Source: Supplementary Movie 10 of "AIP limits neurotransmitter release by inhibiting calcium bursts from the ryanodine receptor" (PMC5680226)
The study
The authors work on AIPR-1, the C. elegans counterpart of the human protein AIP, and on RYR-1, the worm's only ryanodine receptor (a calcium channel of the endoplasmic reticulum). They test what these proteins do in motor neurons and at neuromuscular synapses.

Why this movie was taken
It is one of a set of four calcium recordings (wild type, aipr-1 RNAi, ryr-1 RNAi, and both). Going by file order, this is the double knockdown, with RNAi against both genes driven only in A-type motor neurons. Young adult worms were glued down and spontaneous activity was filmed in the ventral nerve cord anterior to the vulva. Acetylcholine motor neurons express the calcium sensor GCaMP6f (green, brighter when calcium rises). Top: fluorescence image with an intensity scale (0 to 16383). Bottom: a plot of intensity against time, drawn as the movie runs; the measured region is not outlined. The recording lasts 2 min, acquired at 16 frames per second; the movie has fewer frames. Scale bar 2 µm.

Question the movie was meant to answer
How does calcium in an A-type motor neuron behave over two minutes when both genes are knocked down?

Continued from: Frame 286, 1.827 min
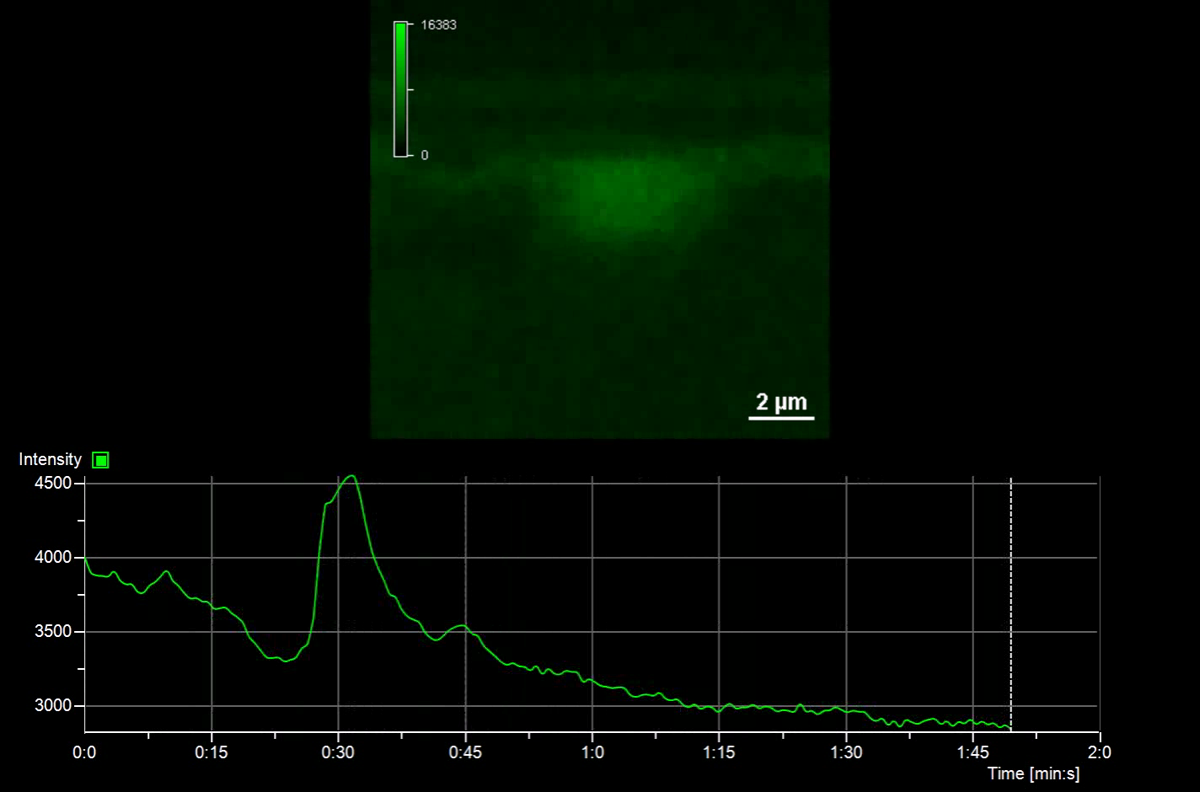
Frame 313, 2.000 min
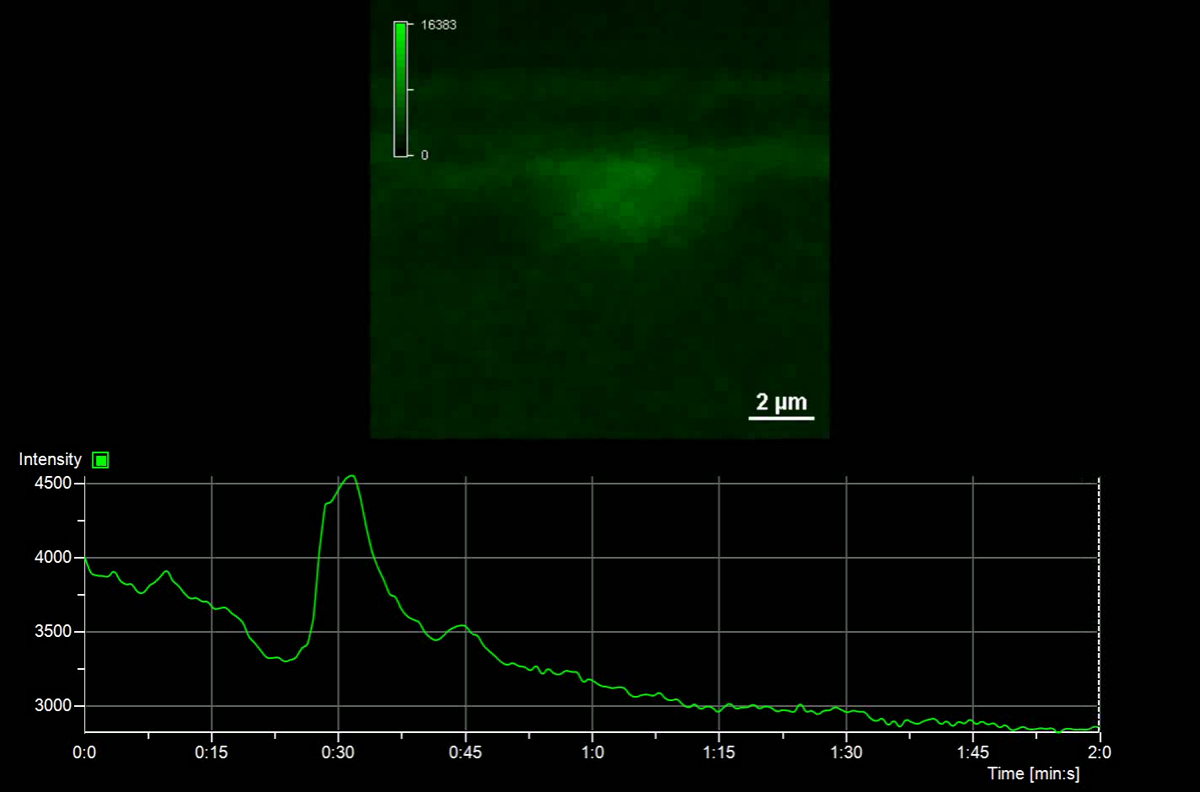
The neuron ends the recording at rest, with calcium entry and removal still close to balance. Its GCaMP6f signal settles from about 2850 to 2820 and lifts to only about 2850 at the end, a change of 1% that is no larger than its usual flicker. In the last second or two the soma's outline becomes more tapered along the cord while the signal barely changes, so the tissue has probably tilted slightly without any calcium burst.

Over two minutes, this cell produced one large, probable calcium transient, shared by the neurites beside it, peaking near 31.5 s and largely cleared within about 20 s, then stayed quiet for some 88 s. The signal finishes about 29% below its start, but that reading includes background; above it, the soma has lost nearly two thirds of its brightness, probably through bleaching plus focus change, though resting calcium may also have fallen. A loss that deep means weak late events would be harder to see than early ones. Voltage-gated entry, perhaps with residual RYR-1 release, can therefore still raise calcium in this cell. Whether knocking down both genes resembles losing RYR-1 alone, as expected if AIPR-1 acts through it, has to be judged against the three companion recordings and more neurons.

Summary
This cholinergic motor neuron, presumably A-type, excites body-wall muscle. Depolarisation admits calcium through voltage-gated channels, RYR-1 can add calcium from the endoplasmic reticulum, and pumps and exchangers remove it, so GCaMP6f rises and falls with activity.

The signal sagged from about 4000 to 3300 by 24 s, with one weak swell near 10 s. About two thirds of this loss came gradually before a body jerk near 19 s, which then blurred the soma and exaggerated the rest. From 27 to 28.5 s the signal climbed steeply, then more slowly, peaking near 4550 at 31.5 s. The tissue moved as well, so the size is uncertain, but the soma and the neurites on both sides rose together, exceeded their starting brightness (the soma by about 11%, the neurites by roughly half) and fell together while the soma stayed nearly still. That favours a real calcium transient. Most of the rise was gone by 41 s. After a faint swell near 45 s, the neuron stayed quiet, drifting to about 2850, probably through bleaching and focus change, perhaps with falling resting calcium.

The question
Partly. With both genes targeted, this neuron produced one large, probable calcium transient in two minutes, followed by long quiet. The plotted rise is about 38% above the preceding floor (14% above the start), but the plot includes background; above it, the soma nearly doubled from a floor partly lowered by defocus. The 0.513 min frame shows it close to its peak; the 1.077 and 2.000 min frames show the decay and silence. Movement, including the defocus seen at 0.321 min, makes the amplitude and the small swells unreliable.

The companion movies give a first comparison, one neuron each. The ryr-1 RNAi neuron also shows a single large transient, near 53 s. The wild-type neuron shows about five large rises, and the aipr-1 RNAi neuron rises repeatedly, about eleven times, with height shrinking as the signal fades. The double knockdown thus looks like ryr-1 knockdown alone and unlike aipr-1 knockdown, as expected if AIPR-1 restrains calcium activity that depends on RYR-1. The tissue moves in these movies too, so counts are approximate, and a firm conclusion needs many neurons and a measure of knockdown efficiency.

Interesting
Movement accompanies the transient: the soma sits roughly 2 µm along the cord during the dim period near 19 s, returns close to its starting place as calcium rises, then drifts away again. The neuron may drive local muscle, stretch may excite it, or focus may inflate the signal. The association is clear, its cause is not. A calcium-insensitive red reference, muscle imaging and paralysed worms would separate these.

The neurites along the cord brighten with the soma and rise further above their starting level. They may belong to this neuron, or to other cholinergic neurons active in the same bout, including ones that escaped the knockdown. Labelling single A-type neurons would tell.

The rise has two phases, a steep climb until about 28.5 s and then a slower one to 31.5 s. Sustained depolarisation, residual store release or refocusing could explain this; confidence is low. Faster volumetric imaging, voltage recording and ryr-1 null worms would test it.

Two weak swells, each 3–4% on the plot and lasting seconds, occur near 10 and 45 s. They could be subthreshold calcium entry or small store release, but focus shifts could mimic them, so confidence is low. Ratiometric imaging, with and without calcium-channel mutations such as egl-19 or unc-2, would help; A-type rhythmic activity depends on UNC-2 (PMC5780044).

